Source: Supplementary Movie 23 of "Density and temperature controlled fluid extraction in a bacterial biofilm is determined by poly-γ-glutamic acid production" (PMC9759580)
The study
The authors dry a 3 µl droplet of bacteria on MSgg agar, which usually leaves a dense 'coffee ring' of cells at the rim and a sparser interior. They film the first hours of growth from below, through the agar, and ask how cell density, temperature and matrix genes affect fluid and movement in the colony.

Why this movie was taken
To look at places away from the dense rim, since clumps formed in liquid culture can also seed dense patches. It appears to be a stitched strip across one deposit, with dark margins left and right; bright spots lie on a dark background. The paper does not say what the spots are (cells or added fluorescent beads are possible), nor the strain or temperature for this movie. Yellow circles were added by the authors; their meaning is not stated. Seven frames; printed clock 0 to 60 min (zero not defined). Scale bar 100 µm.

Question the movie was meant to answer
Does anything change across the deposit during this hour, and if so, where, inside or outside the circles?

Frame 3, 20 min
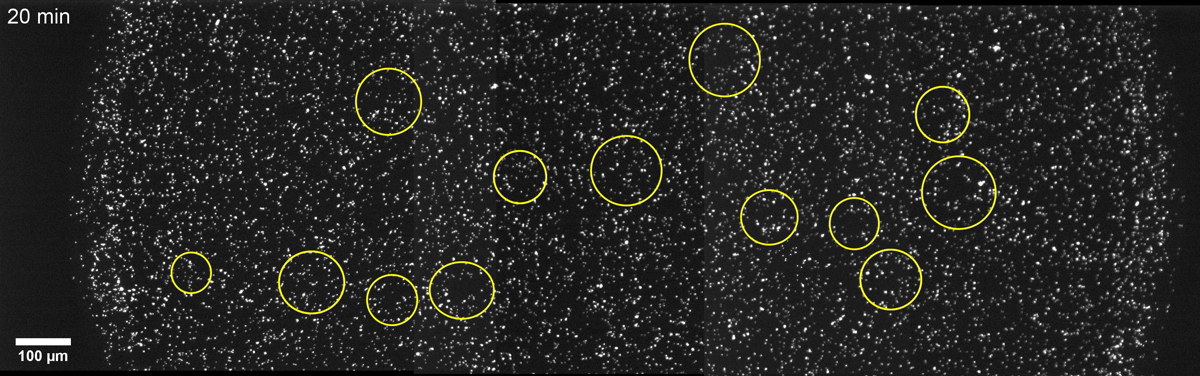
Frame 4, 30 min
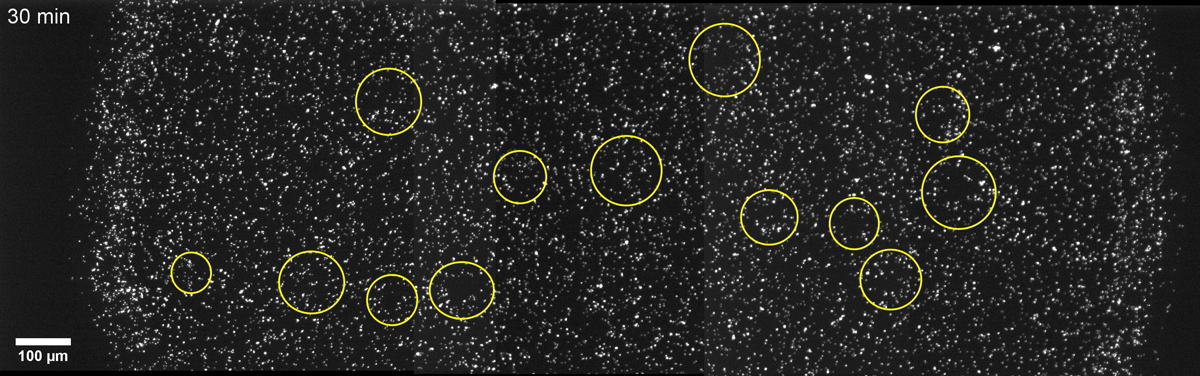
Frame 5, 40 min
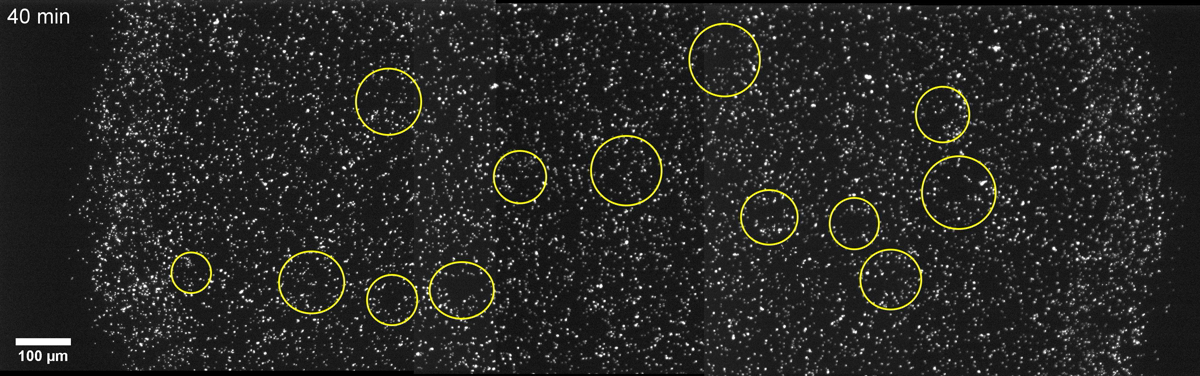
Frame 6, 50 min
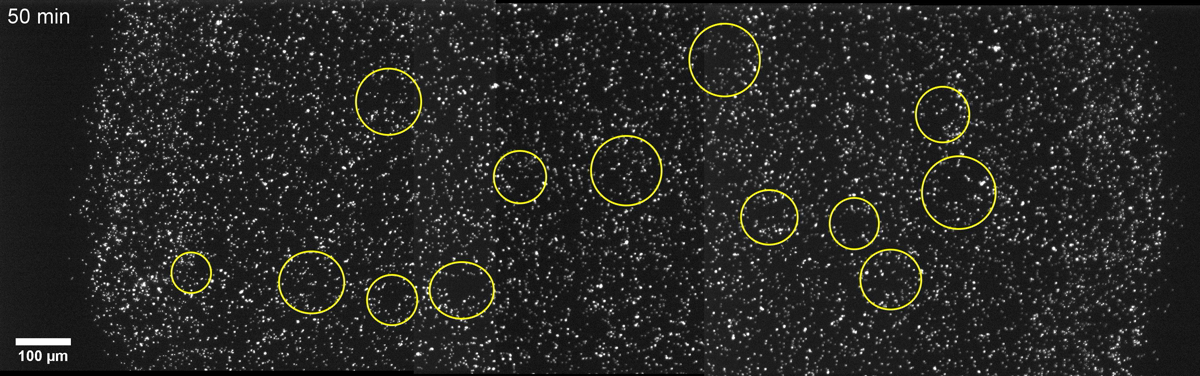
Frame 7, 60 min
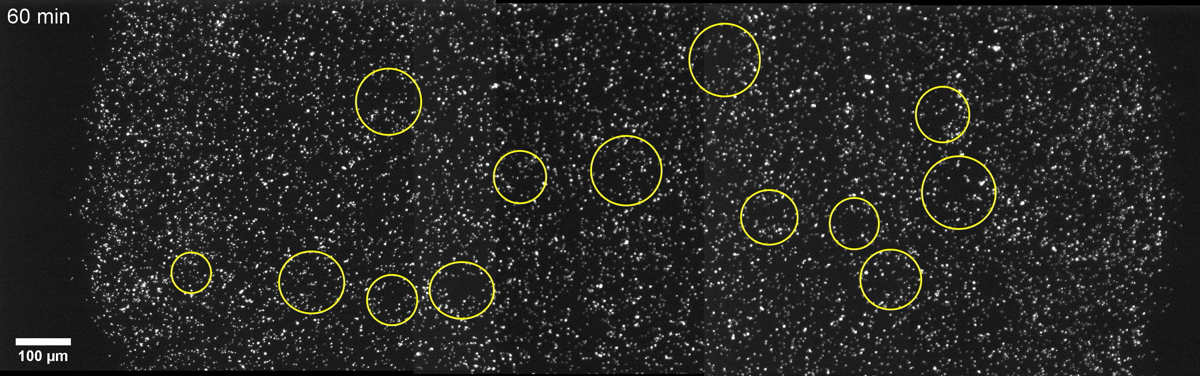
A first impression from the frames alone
A mobilisation front sweeps inward from both edges at similar speed while the deposit barely expands. Seen: from 20 min a rearranged band just inside each margin moves inward at about 5 µm per minute, reaching roughly 250-290 µm, while spots ahead stay fixed. The outer boundary moves only a few micrometres and spot number stays within about 3%. Inference: a wetting front fed from the rim fits. Such a front is much slower than swimming, and division would not relocate spots inward without raising their number if the spots are cells. The rim appears only modestly crowded in this signal, so either low density suffices or the cells are not what is seen.

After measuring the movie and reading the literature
Fluid front carries rim specks into young biofilm
From both edges of one young bacterial deposit a slow front moves inward at about 5 micrometres per minute, and glowing specks lost from the rim appear further in among specks that mostly stay put; this is the kind of fluid front the paper already describes.

What cannot be tested comes first: no bead-only, dead-cell or PGA-mutant version of this movie is available, so its cause rests on the paper's other experiments.

When a droplet of Bacillus subtilis dries on agar, cells pile up at its rim. In this hour-long strip across one deposit, a disturbance enters from 2 of 2 margins and advances in 5 of 5 intervals after the first. Correlation between frames stays near 0.95 in most of the interior and collapses in a band that steps inward. The fronts move at about 4.5-6 µm/min and reach some 240 and 290 µm, while the outer edge does not expand. There is no drift, and the sides move in opposite directions.

The light is moved rather than made. The total is constant within 1%; the rim loses 28% and 20%, and the zones inside gain roughly that, with wide intervals. Transported tracers, probably the beads in the Methods, fit best; the paper does not name the spots. Spot counts rise or fall with threshold.

Two corrections. First, 'mobilisation' is too broad. Of unselected spots in six bands crossed by the front, 52-70% are still in place, against 86% in the middle; only the outermost rim is almost fully rearranged. Newly appeared spots in the front rarely stay 10 min (0.03-0.18, against 0.57-0.75 in the middle), and settle behind the left front more clearly than the right. Flow over stuck particles is an inference, and Movie 7's beads look mostly carried. Second, the interior is not uniformly fixed: 10 of 12 mid-deposit circles lose more spots than 95% of mock discs. The authors presumably drew circles where they saw change, so this is agreement, not independent proof.

The explanation is the paper's central result: a fluid front from the boundary, pushing beads inward at about 2.5 µm/min, shown in Figs 1, 2, 3c and 6 and Supplementary Figs 6-7. Four of five other movies repeat it: Movie 1 (2.6 µm/min), 7, 18 and 19. The uniform Movie 21 turns at once instead. This deposit's front is about twice as fast, unexplained. Passive rewetting is unlikely given the mutants but not excluded.

The authors cite this movie only for local invasion, so its rim fronts are an unremarked repeat of a reported phenomenon. The first reader's wetting-front reading is supported and already published. The held-versus-carried split is a small leftover from one deposit. Interest is low.

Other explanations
Passive rewetting or condensation with no bacterial role (about 5%): this movie cannot exclude it. Against it are the paper's results, not mine: no plateau in pgsB mutants and no fluid at 30 °C; and uniform deposits show no direction.
Growth or division pushing spots inward (about 3%): total light is constant within 1% and the rim loses about what the inner band gains. The low-threshold count does rise 5% behind the fronts, which unclumping would also give.
Imaging artefact such as focus, drift or stitching (about 1%): zero median shift, opposite directions at the two sides, middle unchanged. Background rises 3-4 grey levels behind the front, so some local optical change accompanies it.
Cells swimming inward: not needed for a slow steady band, but 10 min sampling cannot exclude stirring by motile cells behind it (about 1% as the sole cause).

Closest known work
Nearest: PMC9759580 (the source, opened). Same: inward front from the dense rim, beads carried inward, outer edge stalled. Left over: Movie 23's rim fronts are not described, nor that most tracers stay in place as the front passes.
PMC4613199 (passages opened): fluorescent beads as flow tracers on B. subtilis swarms, and it cites inward flow at a colony edge; there the flow is micrometres per second with vortices, not a single front in a dried deposit.
PMC13524836 (passages opened): swelling PGA drives outward cell ejection from B. subtilis biofilms in a microfluidic chamber; same polymer, opposite direction.
PMC4616241 (not opened, abstract opening only): water and surface tension limit B. subtilis swarm expansion.

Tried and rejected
Patch cross-correlation for bulk displacement returned almost only 0-2 px shifts because the stationary majority dominates; it gives no carried-spot speed and itself speaks against bulk sweeping. Left row-block speeds of 8-9 µm/min rejected because the detector jumped to circle areas. Single-spot linking not attempted: about 13 px expected travel against about 8 px spacing. The first 'original versus arrived' split favours sticky spots by construction, so it was replaced by unselected cohorts and a middle-deposit baseline. Its dimmer arrivals are a detection bias, since new spots in the middle are equally dim.

